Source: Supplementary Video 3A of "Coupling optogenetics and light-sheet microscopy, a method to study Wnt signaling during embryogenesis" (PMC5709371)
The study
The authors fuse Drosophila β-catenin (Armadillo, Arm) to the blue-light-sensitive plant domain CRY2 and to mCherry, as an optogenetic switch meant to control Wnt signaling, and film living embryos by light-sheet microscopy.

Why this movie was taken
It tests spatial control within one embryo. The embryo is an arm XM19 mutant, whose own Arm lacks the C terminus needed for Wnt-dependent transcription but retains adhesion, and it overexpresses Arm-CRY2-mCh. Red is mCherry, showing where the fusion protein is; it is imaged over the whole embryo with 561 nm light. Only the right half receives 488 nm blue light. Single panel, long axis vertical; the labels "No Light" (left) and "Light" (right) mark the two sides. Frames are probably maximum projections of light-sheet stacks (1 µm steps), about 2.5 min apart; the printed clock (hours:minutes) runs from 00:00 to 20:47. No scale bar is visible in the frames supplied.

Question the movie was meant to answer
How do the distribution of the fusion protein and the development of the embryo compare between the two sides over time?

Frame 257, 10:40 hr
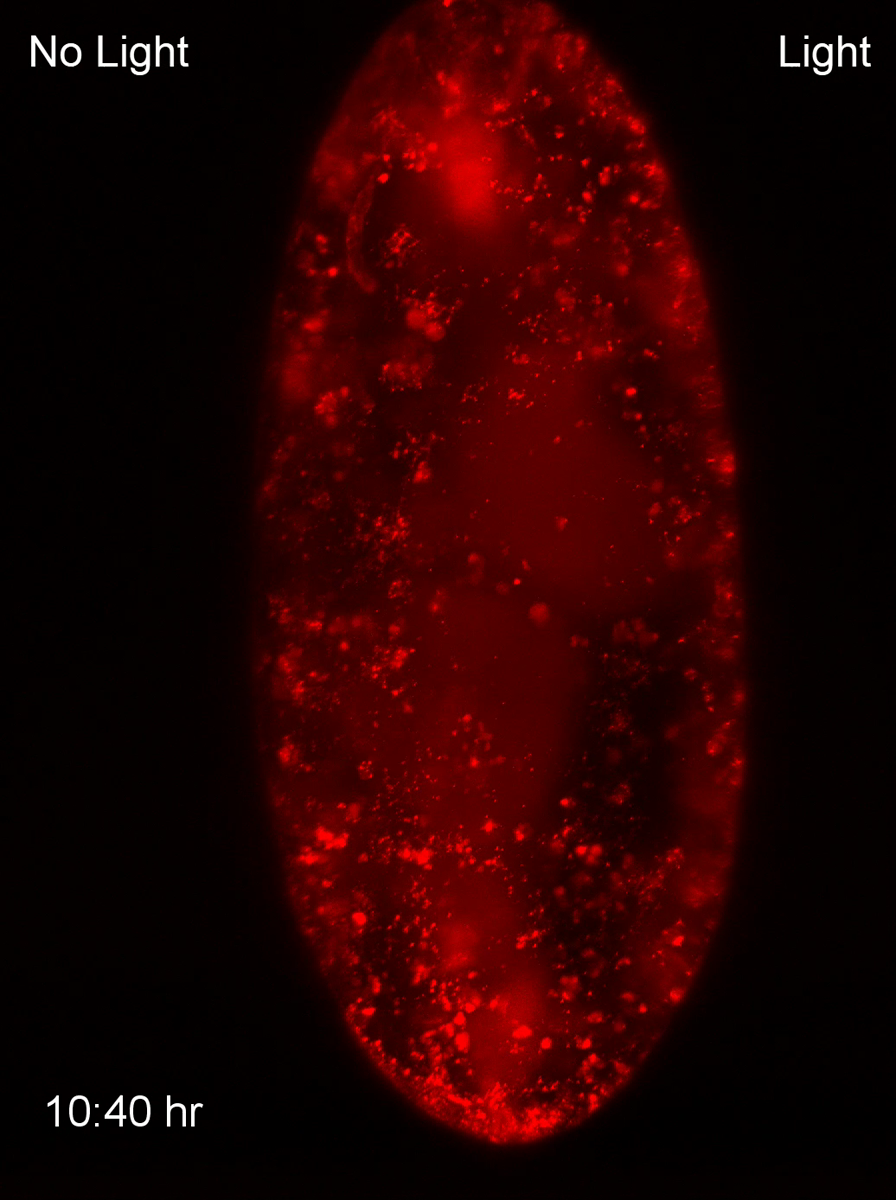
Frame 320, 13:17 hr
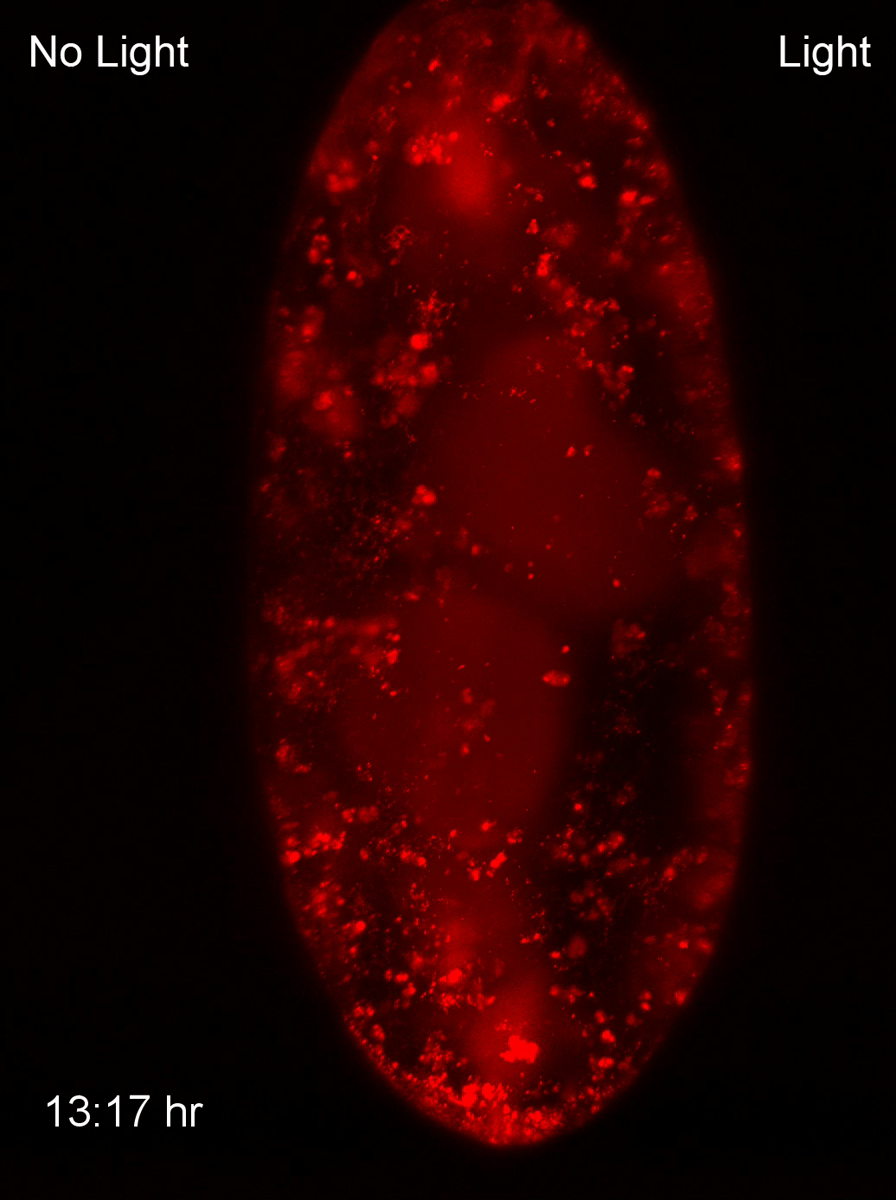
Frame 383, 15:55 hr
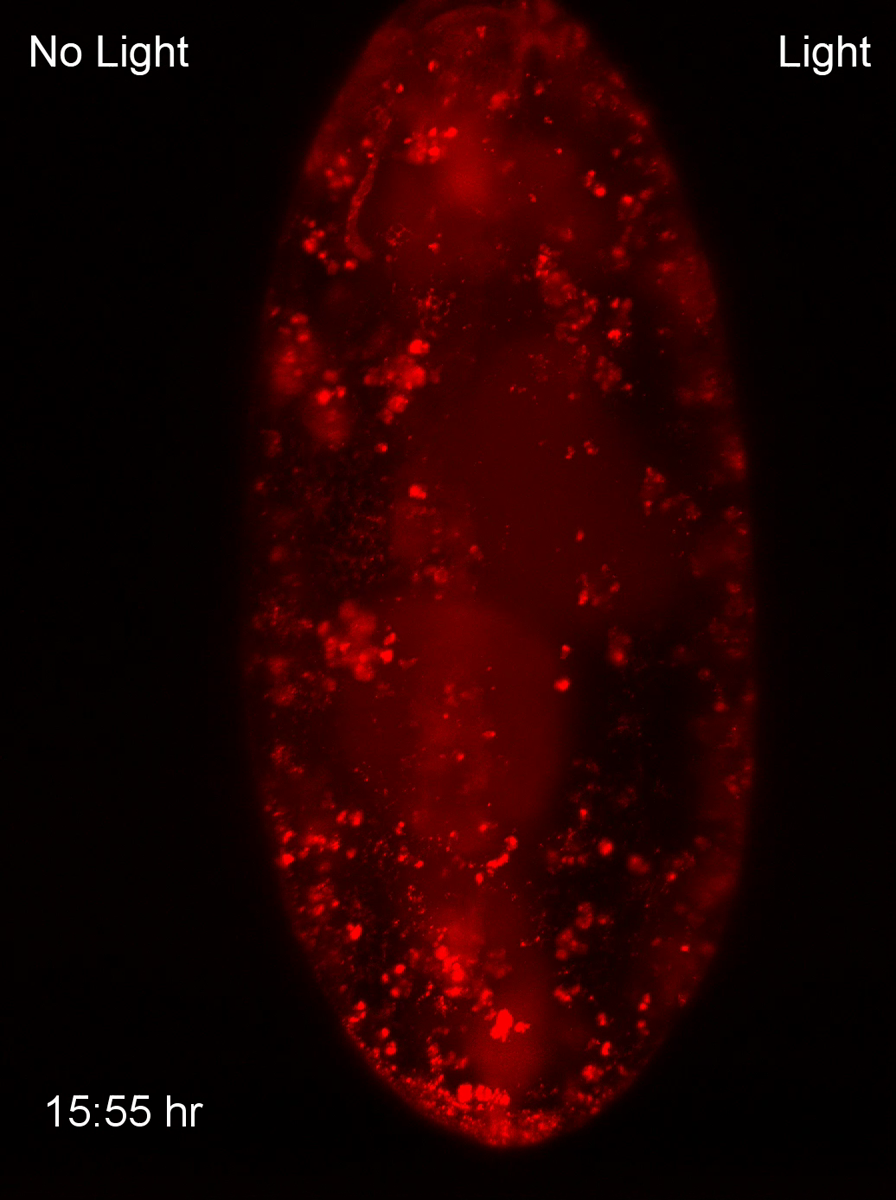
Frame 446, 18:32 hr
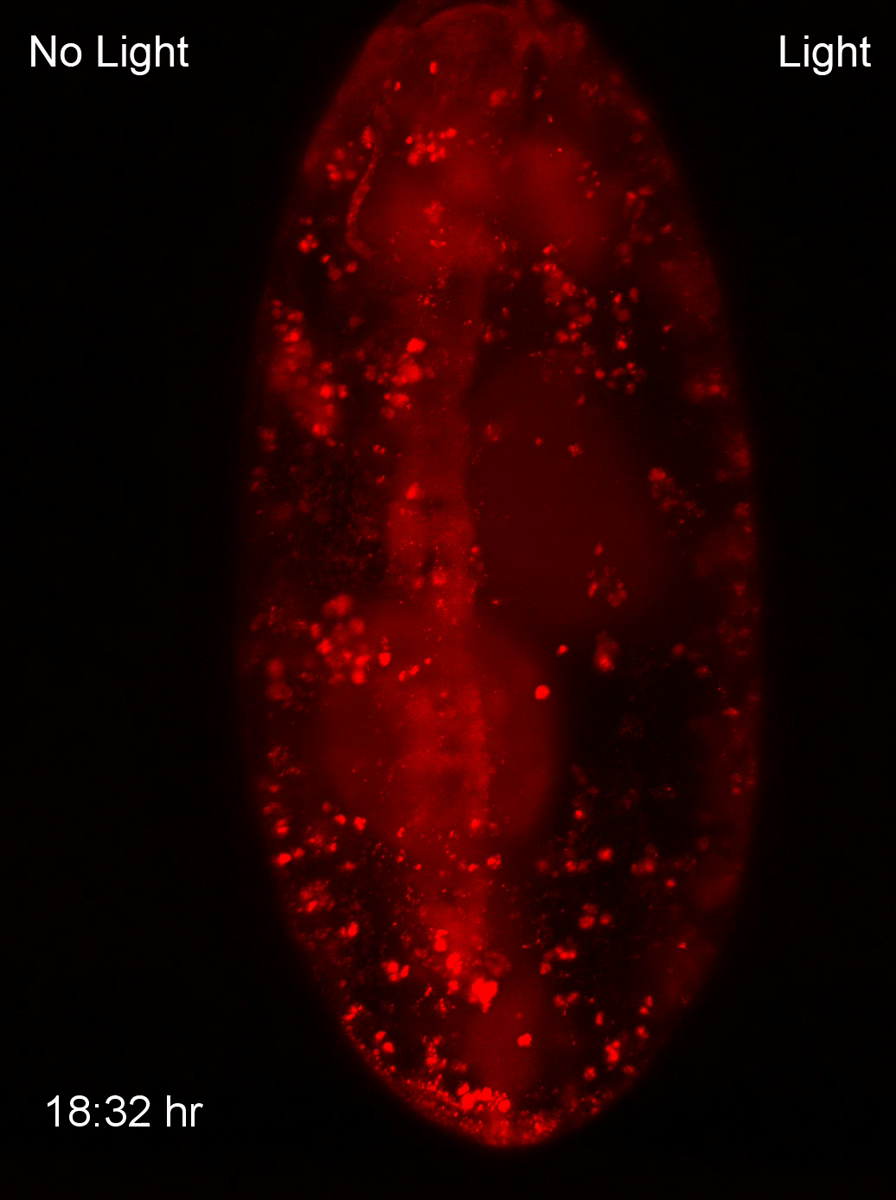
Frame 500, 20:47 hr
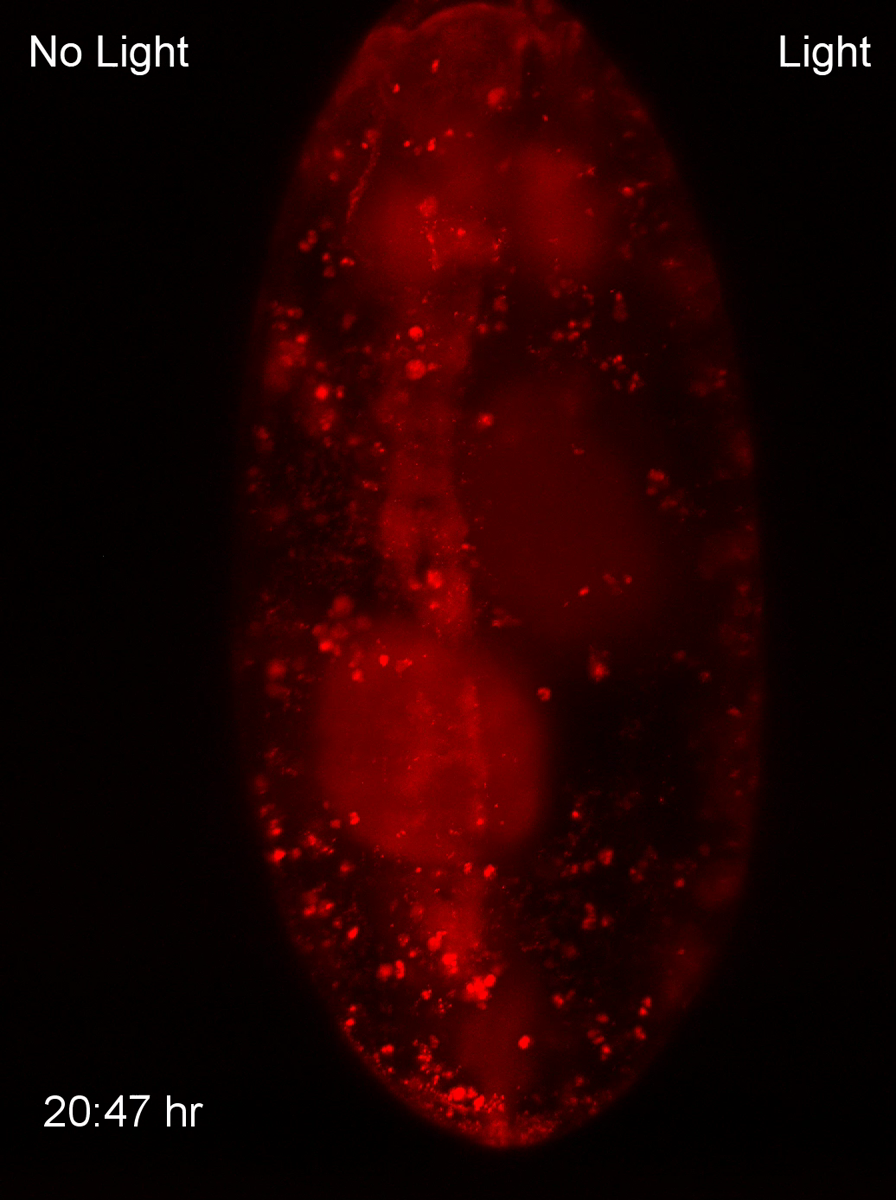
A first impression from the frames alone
A bright posterior aggregate creeps headward for hours while the epidermis stands still, possibly reporting nerve cord condensation. Seen: the aggregate that forms near the tail by about 13:00 moves off the small posterior mass toward the head between about 13:37 and 18:22, then stops. My contact-sheet estimate is roughly 35 µm if the embryo is about 500 µm long. A neighbouring clump further headward moves the same way but about half as far, while bodies beside it on the lit flank do not share the motion. Known: the ventral nerve cord shortens along the body axis late in embryogenesis, its tail end travelling farthest, and this needs glia and hemocytes. Inference: the aggregate may be hemocytes or cells attached to the cord's tail end. The notes call this period near-arrest, so condensation would mean one late organ programme continues while the gut stays uncoiled. Hindgut movement is the main alternative.

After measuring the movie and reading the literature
A bright clump moves beside a still nerve cord
In one fly embryo a bright clump near the tail really creeps about 30 µm headward over five hours, but the nerve cord beside it does not measurably shorten, so the clump is moving by some other means, possibly as a group of debris-filled blood cells.

The ventral nerve cord of a fly embryo shortens late in development, its tail end travelling farthest. The first reader saw a bright clump near the tail creep headward and proposed that it reports this shortening. The movement is real; that explanation fails. What the clump is cannot be tested here, since the movie has no cell marker and no depth.

Seen, in one clump of one embryo: smaller bodies gather between frames 240 and 312, over the diffuse mass near the tail. The clump goes tailward until frame 328, reverses, travels 70 pixels (about 29 µm) headward by frame 442, and stops. The outline shifts only 2-4 pixels, and 0 of 240 tracked spots moved 20 pixels or more headward, so neither drift nor the body wall explains it. The neighbouring clump moves 14 pixels, a fifth as far rather than half.

A shortening cord should move headward in proportion to distance from the head. At 11 of 11 positions along it, shifts were -7 to +12 pixels without that gradient. With bright spots removed, the diffuse cord from frame 385 on gives the same answer, slopes of -0.3 to +1.1%. Imposed shortening of 5% is recovered as 3.4-4.7%, and the same method finds about 20% in the Arm-EGFP control. The cord is dim before about frame 385, so the first part of the window is less secure.

The clump slides to the rear end of a cord signal already present, and a satellite leaves it and returns tailward alone. The presumed hindgut shifts about 15 pixels, so it could account for about a fifth.

Blood cells filled with undegraded fusion protein are my leading identity, at about one half. The authors report such build-up in hemocytes, and hemocytes occupy the space between cord and epidermis. Against it, no other tracked body makes such a run, though fast or fading bodies were under-counted, and 0.1 µm per minute is slow for a free macrophage. Passive transport and gut-wall movement remain open.

One by-product: the cord brightens but does not shorten. Condensation failure is known when hemocyte migration or collagen IV is disturbed and in JNK-pathway mutants; I found none for Wnt loss. But almost everything else is still as well, stages are unmatched, and earlier shortening cannot be judged. I give a specific stall 0.2.

The source figures and supplement I opened do not describe the movement. This is a modest, single-clump movement of unproven identity.

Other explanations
1. Cord condensation carries the clump (0.07). For: direction, plausible speed, docking at the cord end, a 14 px headward shift of the cord-tail clump, -7 px at y 960. Against: no graded shortening at 11 of 11 positions, initial tailward run, independent satellite.
2. Hindgut/posterior mass movement (0.15). For: the clump lies over the mass, whose diffuse centroid shifts headward about 15 px (1023 to 1007) and left 12 px. Against: the clump moves 70 px, from behind the mass centroid to ahead of it, so about a fifth is shared. Depth unknown; local peristalsis of a gut wall is not excluded.
3. Passive debris moved by body fluid, muscle or a contracting thread (0.2). The satellite's return could be recoil. Not testable in projections.
4. Drift, epidermal block or splice artefact (under 0.03): outline and flanks are static.

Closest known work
Nearest opened: PMC10390342 (passages). Condensation has a rapid tail-to-head phase of about 3 h and a slow symmetric phase of about 9 h; blocking hemocyte migration or collagen IV severely inhibits it. Same: tail-to-head direction, hemocyte context. Differs: graded whole-tissue motion, absent here.
PMC9905486 (passages): condensation fails in puc/JNK mutants; it cites Olofsson & Page 2005, which I did not open.
PMC2830251 (passages): hemocytes lie between cord and epidermis, move along the midline, then disperse.
PMC7262594, PMC7612538 (abstracts): macrophages engulf apoptotic corpses.
PMC5709371 (opened): mCherry accumulates in hemocytes.
Left as new: only the track of this one clump, and the absence of detectable cord shortening in this one embryo. I found no paper tying wg/arm loss to condensation failure (title and abstract search only).

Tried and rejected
Cord tail position by threshold in 2C: uninformative because new posterior segments brighten; replaced by local profile tracking. A full stack difference ran out of memory, redone. Spot tracks near the midline mix surface bodies with cord, so the diffuse signal was tested separately with puncta removed. Early condensation, frames 140-230: unreadable, correlations down to 0.28. A midline clump at y about 860 seemed by eye to move tailward during the window; tracking puts this after frame 442. General hemocyte roaming as support: not found, 0 of 240 tracked spots made a similar headward run.

